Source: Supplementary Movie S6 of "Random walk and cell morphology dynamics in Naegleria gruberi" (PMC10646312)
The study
The authors film single Naegleria gruberi amoebae (strain NEG-M) crawling without any directional cue, follow them with an automated stage, and measure their paths and changes in cell outline.

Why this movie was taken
It is an example used to compare the cell's outline with its movement. An untreated cell crawls in liquid growth medium on uncoated glass at 30°C. Imaging is phase contrast with a 40x objective, with no fluorescent marker; thin clear (hyaline) protrusions look dark. The authors call a small bud-like bulge at the trailing end the uroid. Single panel: the grey square is the camera field, placed on a black background according to the stage position, so that the movie is in the laboratory frame. Black areas were not imaged. Images were taken every 1 s; the printed clock reads 2 s to 100 s. Scale bar 20 µm.

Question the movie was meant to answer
How does the outline of the cell change over time, and how does this relate to where the cell goes?

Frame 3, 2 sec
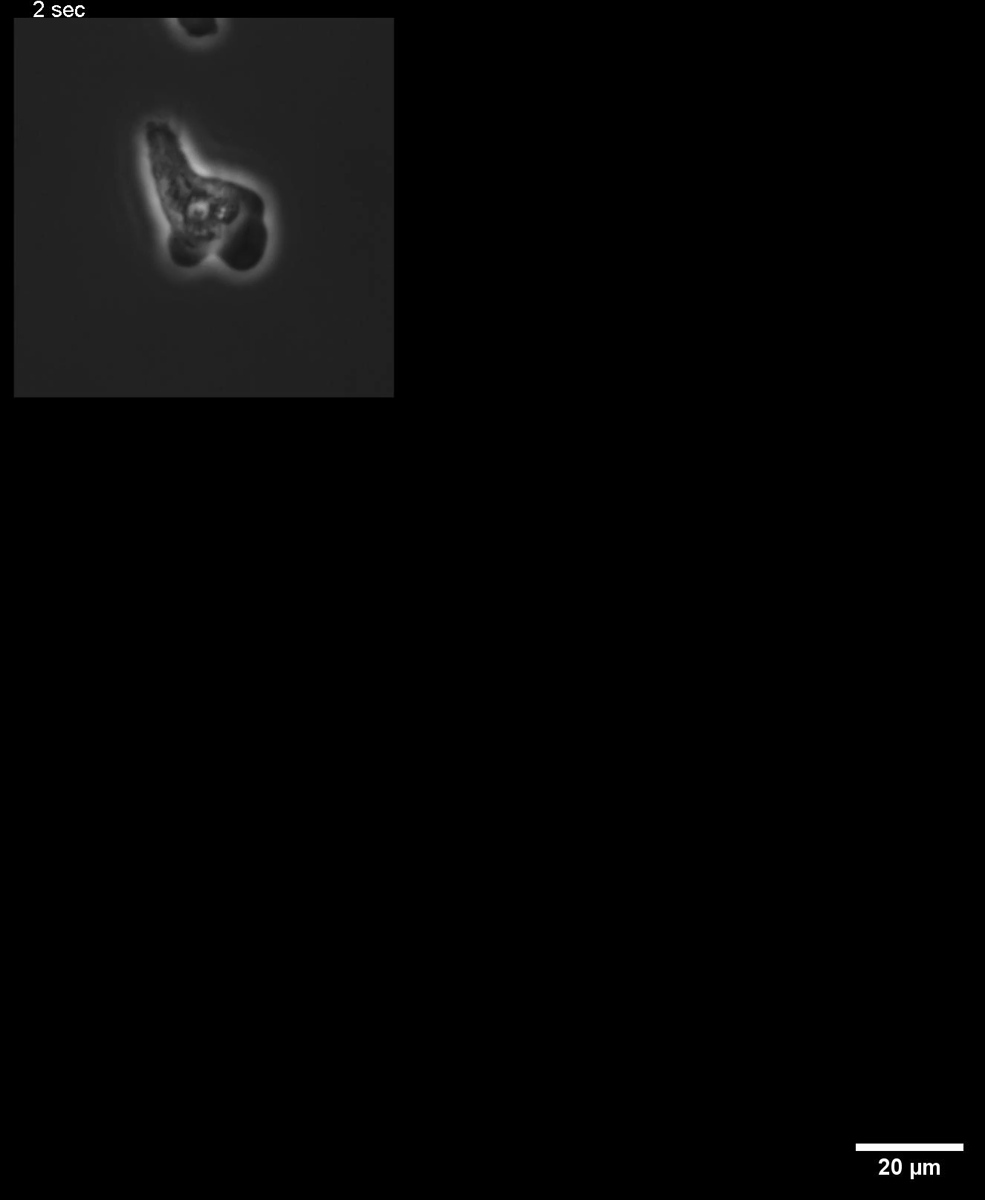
A Naegleria gruberi amoeba crawls by pushing out broad, clear pseudopods in front while its granular cytoplasm flows in behind and its rear retracts. In other work, interphase amoebae lack cytoplasmic microtubules (PMC9036621), so an actin cortex does the shaping; protrusions can be actin-filled or actin-free blebs (PMC13598255), and myosin II contracts the actin network of extracted cells (PMC12139777). Such contraction probably raises the pressure that swells protrusions and pulls in the tail. With no chemical gradient here, any choice of direction must arise largely inside the cell, and the movie asks whether the place where the outline bulges predicts where the body goes.

By 2 s the cell is strongly polarised, about 30 µm long and already moving: the narrow, rough-edged tail has advanced about 4 µm since 0 s. The main hyaline bulge, dark because it excludes granules and organelles, pointed off one flank at 0 s. It stopped there, and a new lobe has pushed forward from its side while a smaller lobe at the other corner edged ahead, leaving a cleft. These look like competing fronts. The granular body holds a few bright, round inclusions, probably vacuoles. A second cell lies at the field's edge.

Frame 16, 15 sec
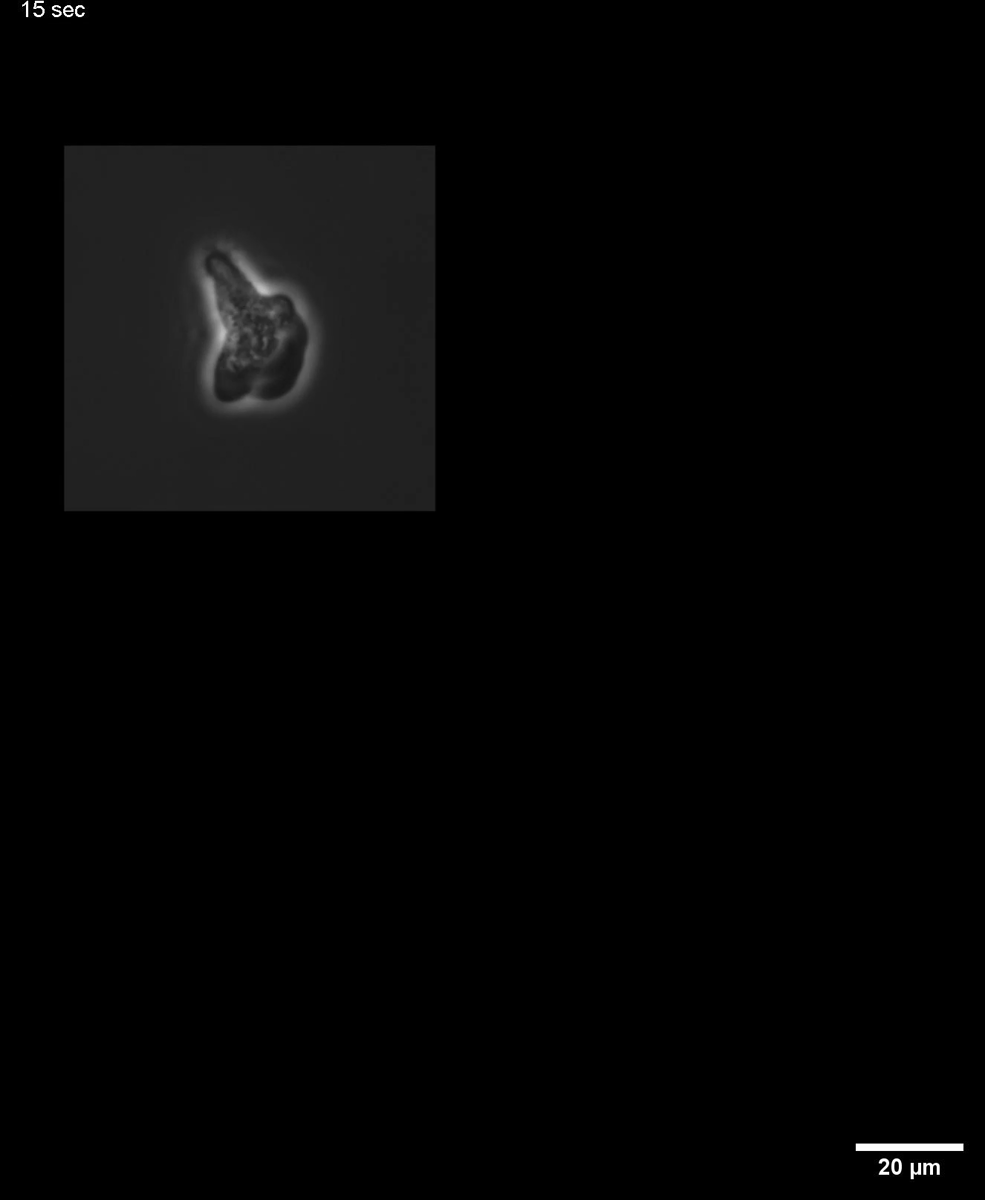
The amoeba now crawls fast and fairly straight by adding pseudopods one after another: front and tail each advance about 25 µm in 13 s, about 2 µm/s. Neither of the two competing lobes won. Clear cytoplasm bridged the cleft by 3–4 s, and at 5 s one rounded lobe led from the middle while both neighbours stayed behind. By 8 s a new lobe bulged from one side of the front, and by 10–11 s another had swelled beside it, while granules entered the older one.

That older lobe then barely moved relative to the glass as the body passed, ending as a flank bump by 15 s. It was probably held by adhesion or simply no longer driven forward. Individual bulges therefore swing from side to side, but their sum keeps the heading. By 15 s the front is split again.

The tail follows at the same pace and now ends in a rounded, uroid-like bud, consistent with actomyosin contraction at the rear, though myosin is not visible here.

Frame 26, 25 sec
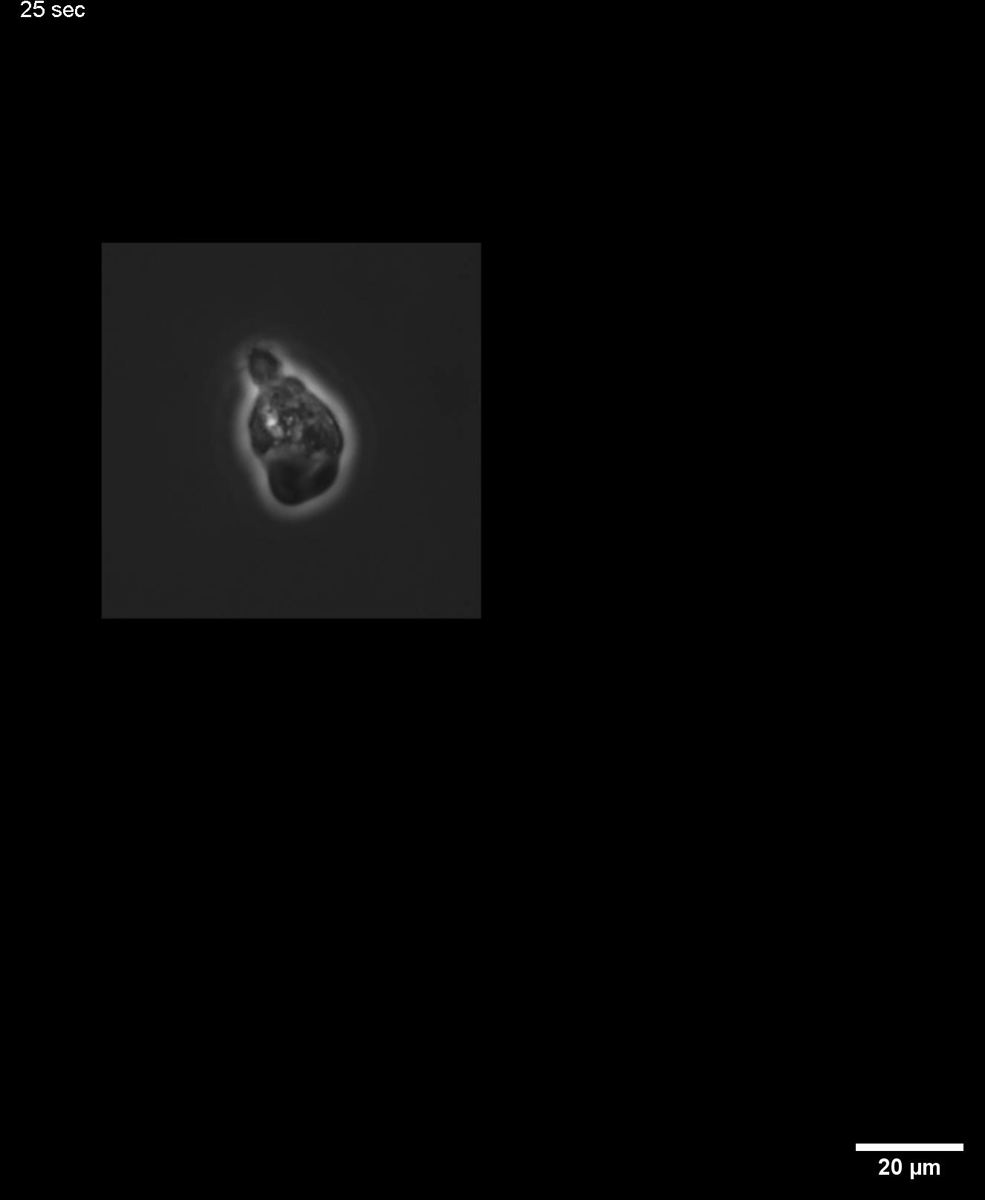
The amoeba keeps crawling at about 2 µm/s, about 20 µm in 10 s, and it now settles a contest between fronts by opening a new lobe between them. By 17 s two hyaline bulges were active almost at right angles, one ahead and one on the flank. The flank bulge then stayed nearly fixed on the glass, filled with granules and was absorbed as the body passed, repeating the earlier pattern. Around 20 s a fresh lobe swelled just ahead of it, leaving a cleft beside the older front lobe at 22 s. Clear cytoplasm bridged that cleft by 23 s, as at 3–4 s, and at 24 s a single rounded lobe burst from the middle of the bridge. Both neighbours stayed behind and took in granules. By 25 s the new lobe had widened toward one side. The heading therefore follows a compromise, perhaps because actin assembly or cortical weakening spread between neighbouring sites.

Meanwhile the long tail shortened into a round uroid behind a narrow neck. Rear contraction probably squeezed its contents forward, although adhesion could also hold the bud back.

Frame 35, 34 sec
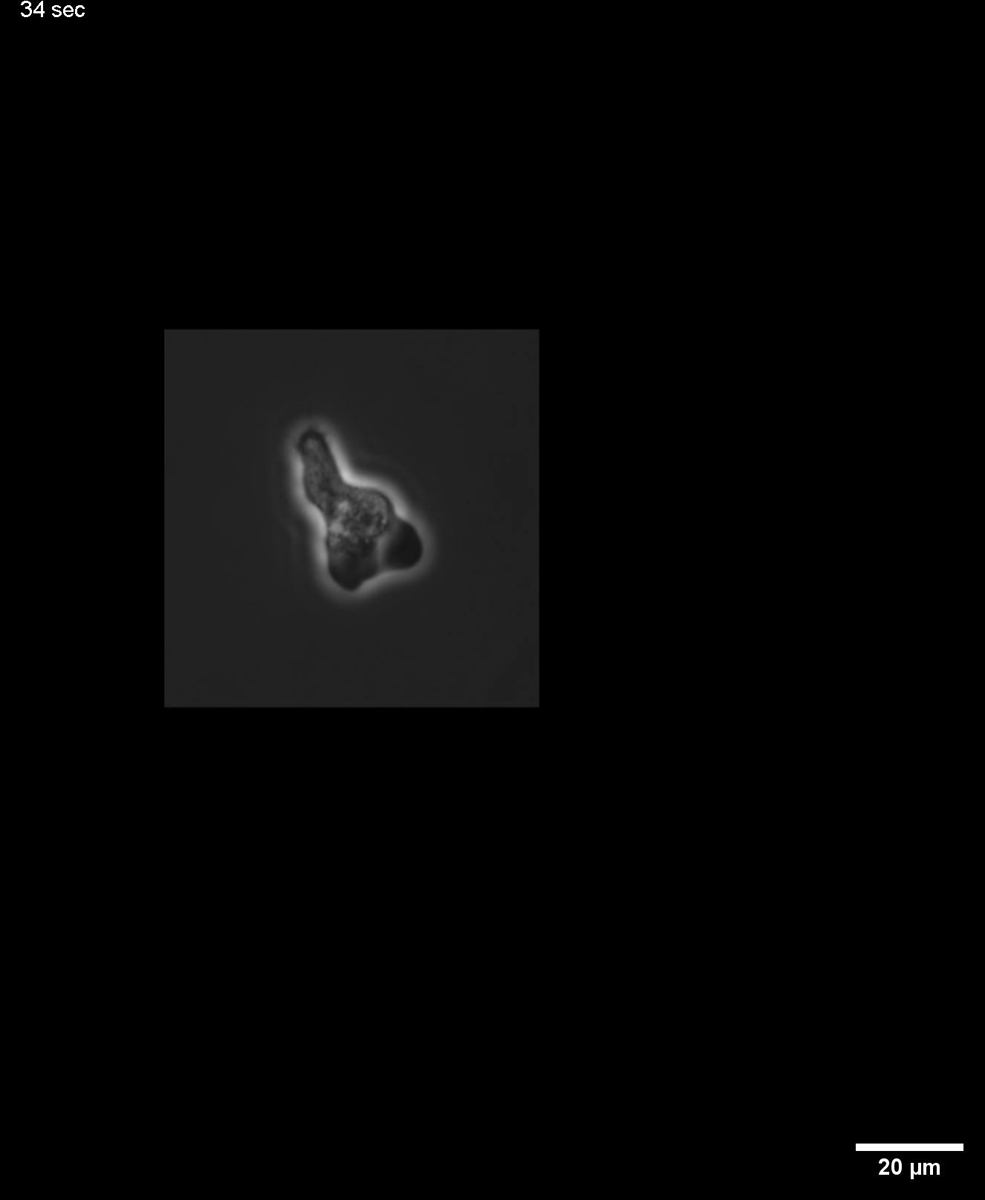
The amoeba now steers by replacing its leading lobe rather than averaging rival ones, so the earlier idea of a compromise cap held only briefly. At 26 s a round hyaline lobe burst from one corner of that cap. By 28 s it was the sole front, about 10 µm beyond the 25 s edge, and the body swung toward it. Granules entered the lobe through a waist by 30 s. A lobe on the opposite side led at 31–32 s, then another pushed from the first side by 34 s as granules entered its predecessor. These alternating bulges partly cancel, leaving a modest turn.

Such rapid, smooth, granule-free swelling suggests pressure pushing on a locally weakened cortex, but fast actin assembly could look similar here.

The tail still advanced about 18 µm in 9 s. The uroid bud lost its neck and merged into a slender tail as the main body of granules moved forward, probably driven by rear contraction, although stretching between an advancing front and an adhering tail could contribute.

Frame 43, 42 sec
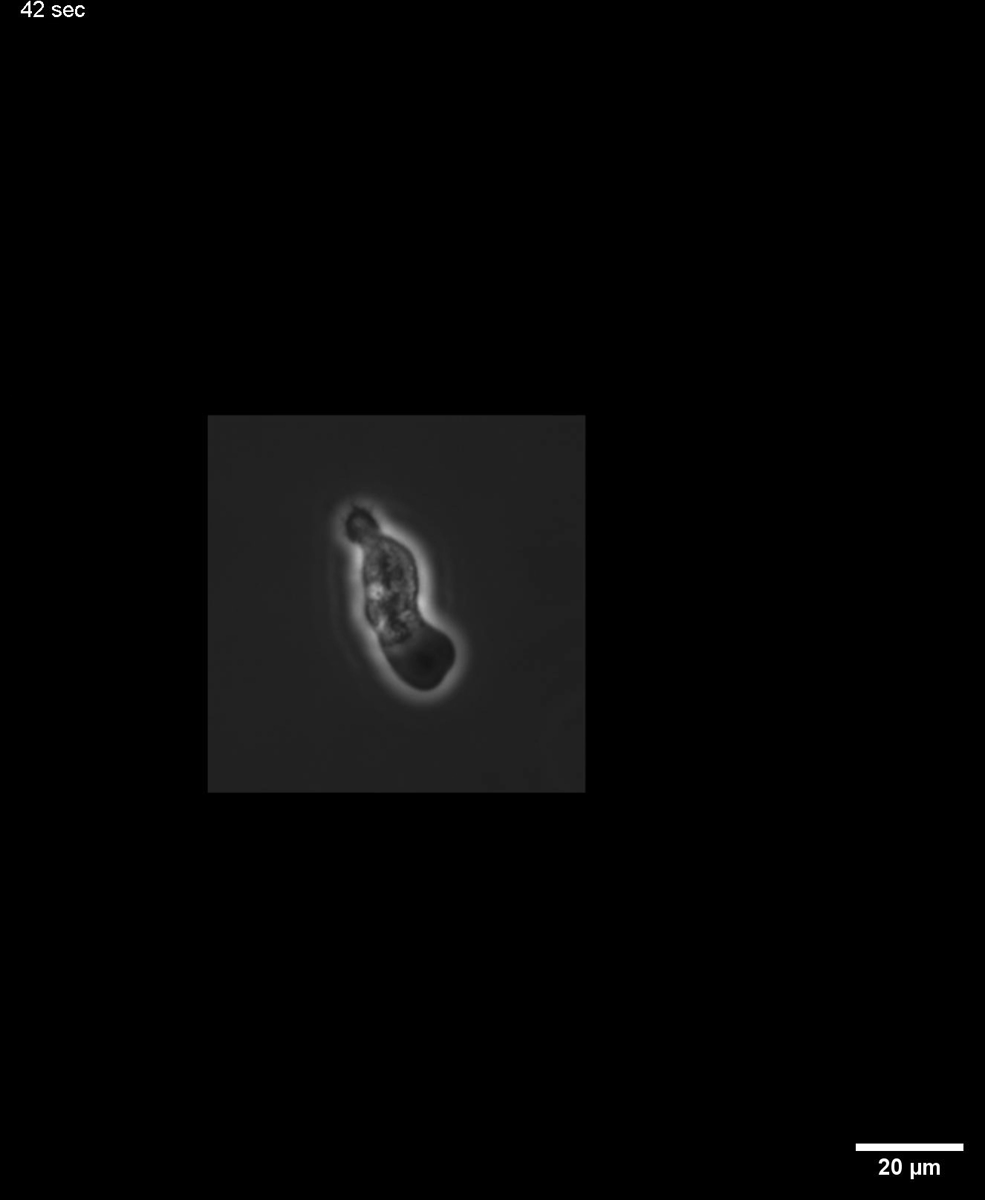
The amoeba ends the alternation between fronts and channels its advance into one broad pseudopod, becoming a streamlined slug. The side lobe seen at 34 s spread across the front by 35 s while granules filled its older rival. At 37 s a new hyaline lobe opened at the nose between the two, much as at 24 s, and by 38 s it led. The leftover side bulge was a small bump that the body absorbed by 39 s. With a single outlet, the front outran the tail, and the cell lengthened from about 32 to 37 µm. At 42 s the cap bulges to one side, a possible start of the next turn.

Granules stop abruptly behind this cap, perhaps held back by an actin meshwork, or simply lagging behind faster clear fluid.

The tail still moves at about 2 µm/s, and its slender extension shortens again into a necked uroid with fine projections. This bud therefore forms and dissolves repeatedly, consistent with cycles of rear contraction; the projections could be adhesive remnants.

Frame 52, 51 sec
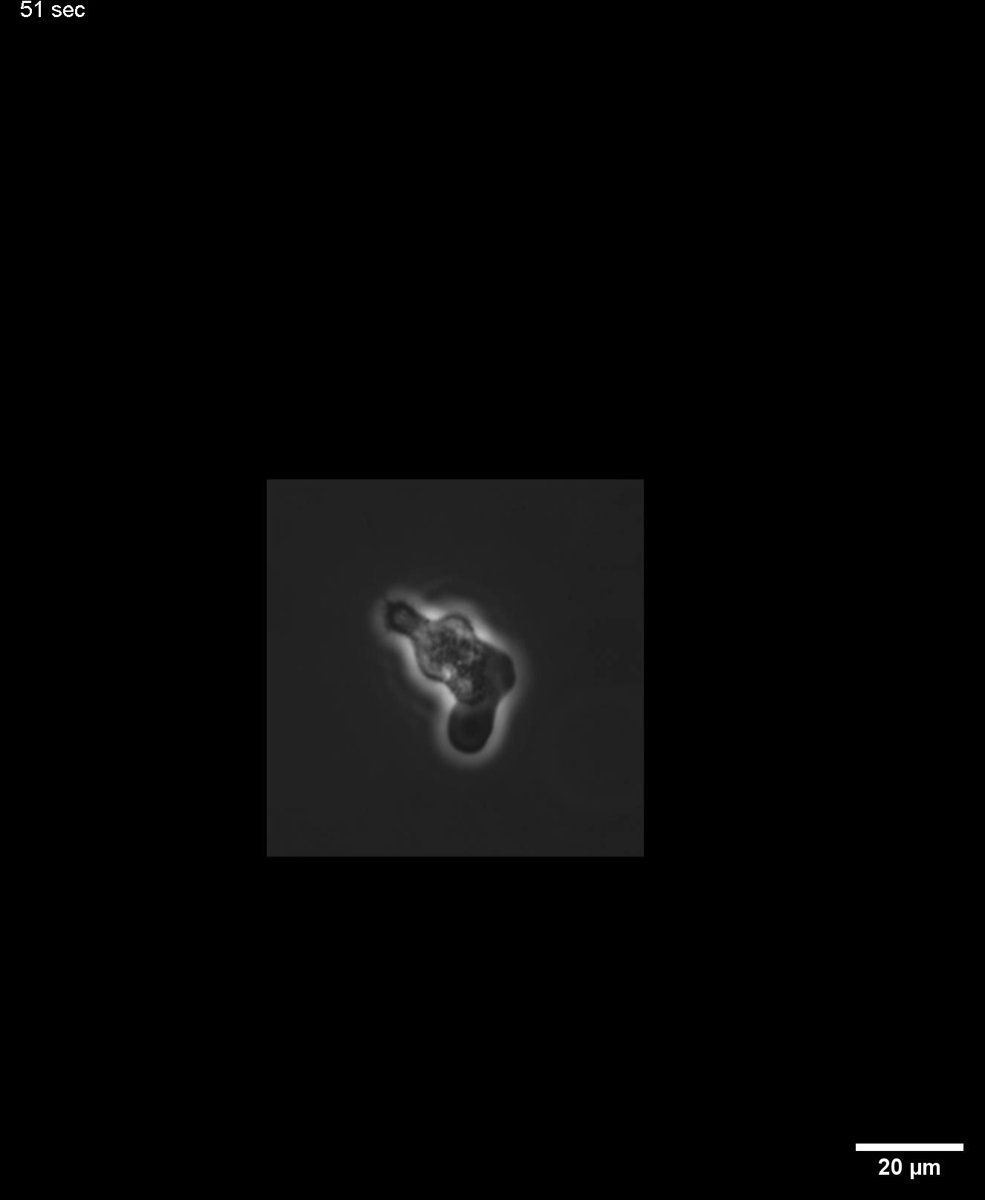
The amoeba turns pressure or actin assembly sideways, stalls its front, then restores its advance with new lobes nearer the old heading. The sideways swelling of the 42 s cap was the start of a turn, but one only partly carried through. By 44–45 s it had become a hyaline lobe on the flank, pointing outward and slightly rearward, and granules streamed toward it and into the old nose, ending the streamlined slug. The nose hardly advanced from 43 to 46 s while the tail kept moving at about 2 µm/s, so the body compacted to about 31 µm. Rear retraction therefore does not need simultaneous forward extension. This suggests active contraction, although the flank lobe was still growing and could have drawn cytoplasm toward it.

By 48 s a new lobe bulged diagonally forward; by 50–51 s another had budded from its side, closer to the original direction. The flank lobe, now granular, stayed nearly fixed on the glass as a bump. The body's heading shifted only about 10° toward that flank, so a large bulge steers strongly only if it keeps growing. The necked uroid widened into a stubby cylinder from 46 s.

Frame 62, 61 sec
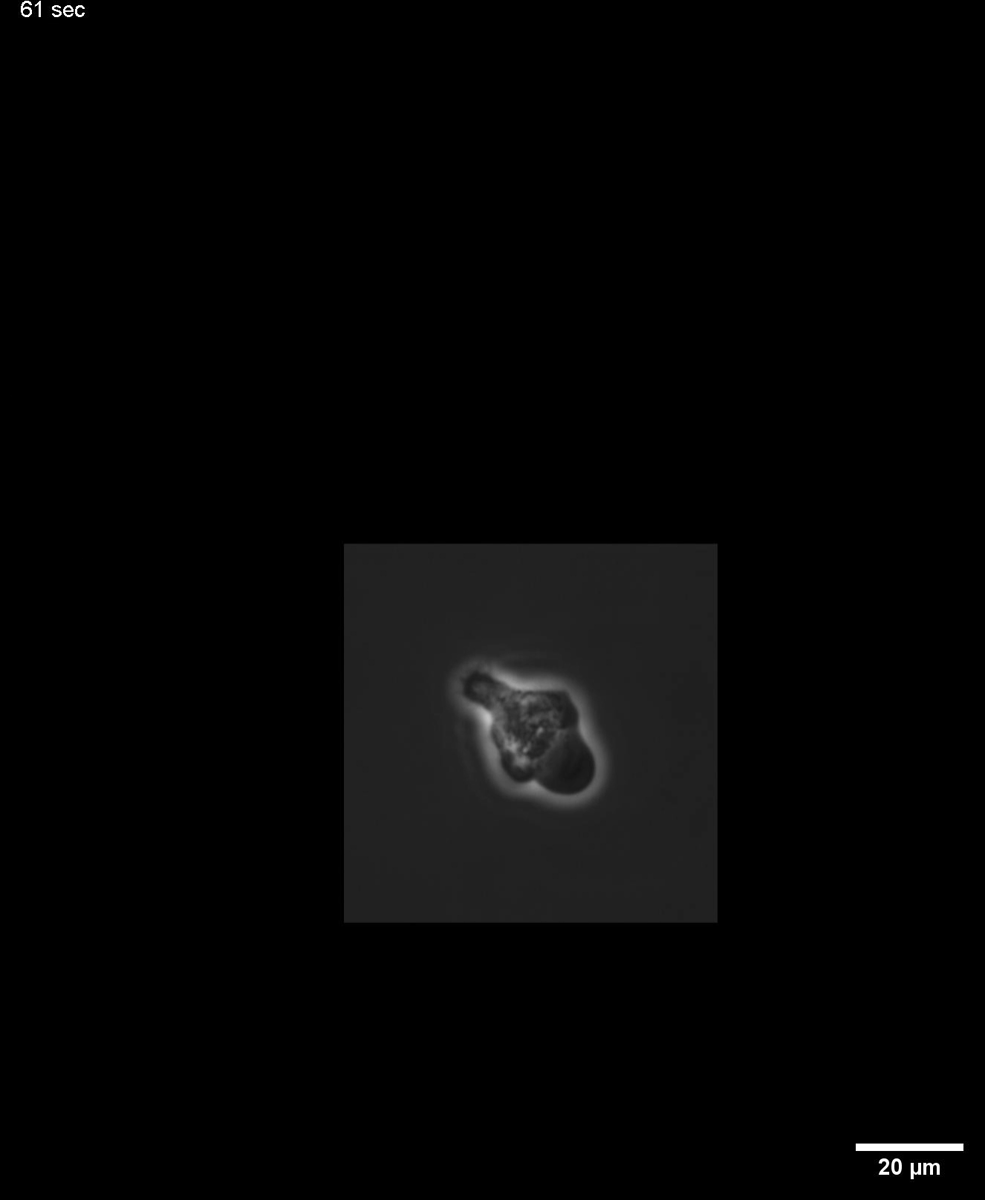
The amoeba again settles a contest between fronts by opening a new pseudopod between two rivals. The lobe that led at 51 s stalled on the glass and filled with granules, while clear cytoplasm swelled broadly from its neighbour by 53 s and budded outward at 54 s. By 56 s a hyaline crescent joined both sides. It broke into two separate bulges by 58–59 s, but neither advanced much further. At 60–61 s a single large lobe burst out between them, leaving both as granular shoulders.

Front and tail each gained about 20 µm in 10 s, so the cell stayed about 30 µm long. The side-to-side activity did not cancel completely: the heading shifted a further 10–15° toward the flank that budded at 54 s, the same way as the previous turn.

A curved boundary separates the new lobe from the granules, as at 53 s. It may be a remnant of old actin cortex: on glass, stained Naegleria blebs have such actin arcs behind them (PMC13598255). That would favour pressure-driven swelling, though an actin meshwork excluding granules could look alike. The short uroid keeps pace, so rear retraction probably continues steadily while the front reorganises.

